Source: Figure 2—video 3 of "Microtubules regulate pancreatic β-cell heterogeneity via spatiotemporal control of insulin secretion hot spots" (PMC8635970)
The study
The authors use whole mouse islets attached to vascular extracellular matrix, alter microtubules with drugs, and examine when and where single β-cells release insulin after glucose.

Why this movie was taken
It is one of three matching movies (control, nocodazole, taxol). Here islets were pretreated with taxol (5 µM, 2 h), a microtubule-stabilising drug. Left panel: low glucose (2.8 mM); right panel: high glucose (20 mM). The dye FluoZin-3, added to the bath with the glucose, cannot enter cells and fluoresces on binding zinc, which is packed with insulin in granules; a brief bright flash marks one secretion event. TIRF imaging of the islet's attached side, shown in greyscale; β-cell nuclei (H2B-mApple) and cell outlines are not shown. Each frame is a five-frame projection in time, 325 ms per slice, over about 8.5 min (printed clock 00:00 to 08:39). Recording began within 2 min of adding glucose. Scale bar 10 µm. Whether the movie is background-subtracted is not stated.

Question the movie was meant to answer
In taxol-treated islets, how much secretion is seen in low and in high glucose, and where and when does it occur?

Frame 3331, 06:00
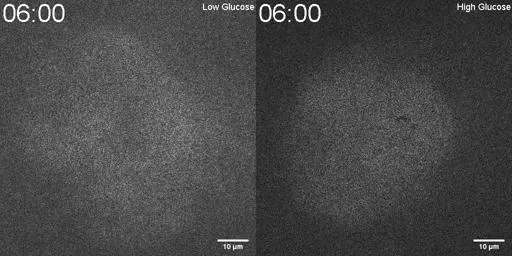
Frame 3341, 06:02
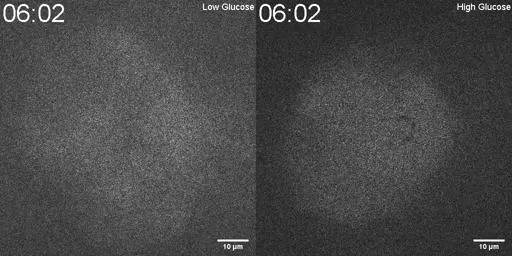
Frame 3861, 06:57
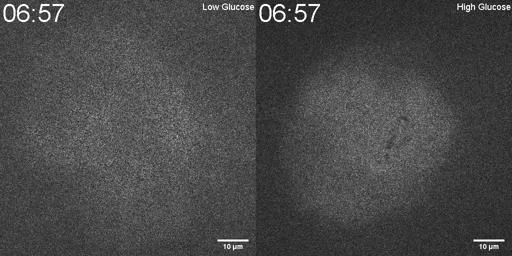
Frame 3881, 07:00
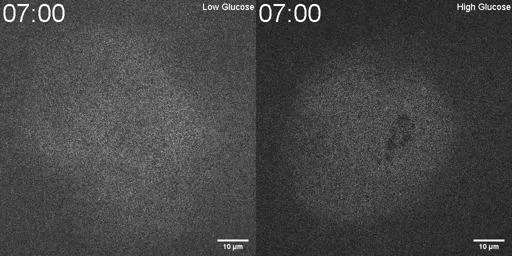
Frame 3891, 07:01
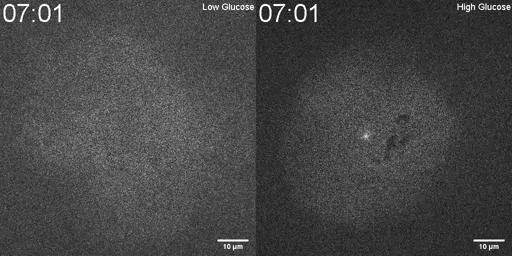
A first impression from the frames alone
One cell-sized area of the high-glucose islet turns into a growing, lobed dark patch late in the recording. Seen: a few-micrometre arc at about 05:58-06:02 is nearly absent at 06:25 and 06:40, is a cluster at 06:55, and becomes a scalloped area about 17 by 20 µm with darker foci by 08:39. Its interior at 08:39 looks smoother than the surrounding grain. Knowledge: a projection of variation between frames reads near zero where the detector is clipped. Inference: one or two cells become progressively very bright in the zinc/dye channel over about 2.5 minutes, perhaps through loss of membrane integrity with dye entering zinc-rich cytoplasm, or through sustained zinc discharge. Exclusion of dye by a closely pressed membrane remains possible. If it is clipped brightness, the largest zinc signal in this islet is displayed as darkness and would be missed by flash counting.

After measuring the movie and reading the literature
Dark patch is probably camera overload, not biology
In a movie made by subtracting each frame from the last, the growing dark patch is probably the brightest part of the islet overloading the camera, as seen in three of ten islet panels, and such patches may hide insulin-release flashes.

When β-cells release insulin, zinc escapes with it and the bath dye lights up. This movie does not show that light directly. The authors subtracted each image from the previous one and kept the largest of five differences, so a dark area is one that hardly fluctuates.

Two limits come first. Raw camera counts, which would settle the matter, are not available. And the taxol patch itself is not constant: its noise over time is 6.4 in the grey part and 4.6 in the foci, against 5.5 in the bath.

The patch is real. It is absent until about frame 3300, flickers, and ends at about 260 µm2 with little grain inside. It crosses the borders of at least three outlined cells.

If dye were squeezed out, camera noise should remain. If the camera were overloaded, successive images would be identical. Alone, the taxol patch cannot decide between these. In one of three affected islets, nocodazole, the patch passes through the same grey stage and then becomes flat black, a constant near 11 with spread about 1 or less, beside a bath spread of 6-7. In three of three, the patch arose where the islet was already brightest: random placements did as well in only 11, 6 and 29 of 1000 trials for taxol, control low and nocodazole. Grain also rises late across the taxol islet. I infer that slow brightening carried the brightest region over the camera's limit.

Three measurements do not fit neatly. Simple clipping does not reproduce the grey stage. Patch size does not follow islet grain from frame to frame, and falls when the islet looks brighter.

So the reader was probably right that brightness is shown as darkness. The added story, one or two cells leaking or discharging zinc, is untested and not supported: the site was bright from the start, and a control islet in low glucose does it too. Persistent patches occur in three of the six main panels, and in none of four shorter KCl panels.

A possible consequence was counted in one islet only. In nocodazole, an unvalidated detector found 13, 47, 23, 6, 2 and 1 flashes inside the patch in successive 100-frame samples, against 12, 56, 84, 107, 52 and 36 outside. Overload could hide flashes, but a real decline, or patch edges counted as flashes early on, could also contribute. The paper's pooled time courses cannot tell. Verdict: a probable camera artefact, worth a caution rather than a discovery.

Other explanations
1. Dye exclusion by closely pressed membrane (about 6%). For: dark, lobed, near bath level with bath-like noise in taxol. Against: a region without dye should still carry camera noise, unlike the nocodazole core; all 3 patches arose where signal was highest. Not excluded for taxol taken alone.
2. Local biological cause of the brightness: one or two cells losing membrane integrity, or sustained zinc discharge (about 7%, a sub-case of saturation, not added to the 88%). For: clipped pixels hide how bright the area became. Against: site bright from the first frames, modest islet-wide brightening, outlines crossed, present in control low glucose. Untested: no viability dye, no raw data.
3. Focus or drift (about 2%). Against: outline stays put and grain rises.
4. Video compression or display clipping (about 2%). Against: footprint recurs over hundreds of sampled frames; black level about 11, not 0. Compression may still lower the grain in the grey zone.
Unlisted causes, about 2%.

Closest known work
Nearest opened: PMC8635970 (source, passages and figures). Same assay and the same movies; it notes donut-shaped flashes from bright centres but, in what I read, not cell-scale dark areas. Left as new: only a caution that cell-scale patches in these subtracted movies are probably saturated, and may be blind to flashes. PMC10632159 (passages opened by keyword): FluoZin-3 TIRF on whole-mount islets; nothing on saturation or gain among the words searched. PMC3880299 (keyword search only): EMCCD against sCMOS cameras; no match. PMC8443689, PMC5860167 and PMC7985533 were seen only as search openings, not opened. That noise falls when a detector saturates is established camera knowledge; I did not find a paper documenting it for this assay.

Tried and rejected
First patch mask caught only the darkest foci (84 px); replaced. Extrapolating grey level against grain to find the zero level gave 28, in conflict with the directly seen constant of about 11; the direct value was used. Hard clipping alone for the grey zone: poor fit. Patch area against islet grain: rho 0.50 raw, but 0.11 (p 0.25) after detrending; against islet grey level rho 0.05 raw and -0.31 detrended. The automatic black/relative-dark count reads 0 for the visible taxol patch, so its zeros are not evidence of absence elsewhere; absence rests on viewing sampled frames. AUC alone is generous for a smooth central area, so a random-placement test was added. The 'far' grain column in a check included the scale bar and was recomputed in a check.

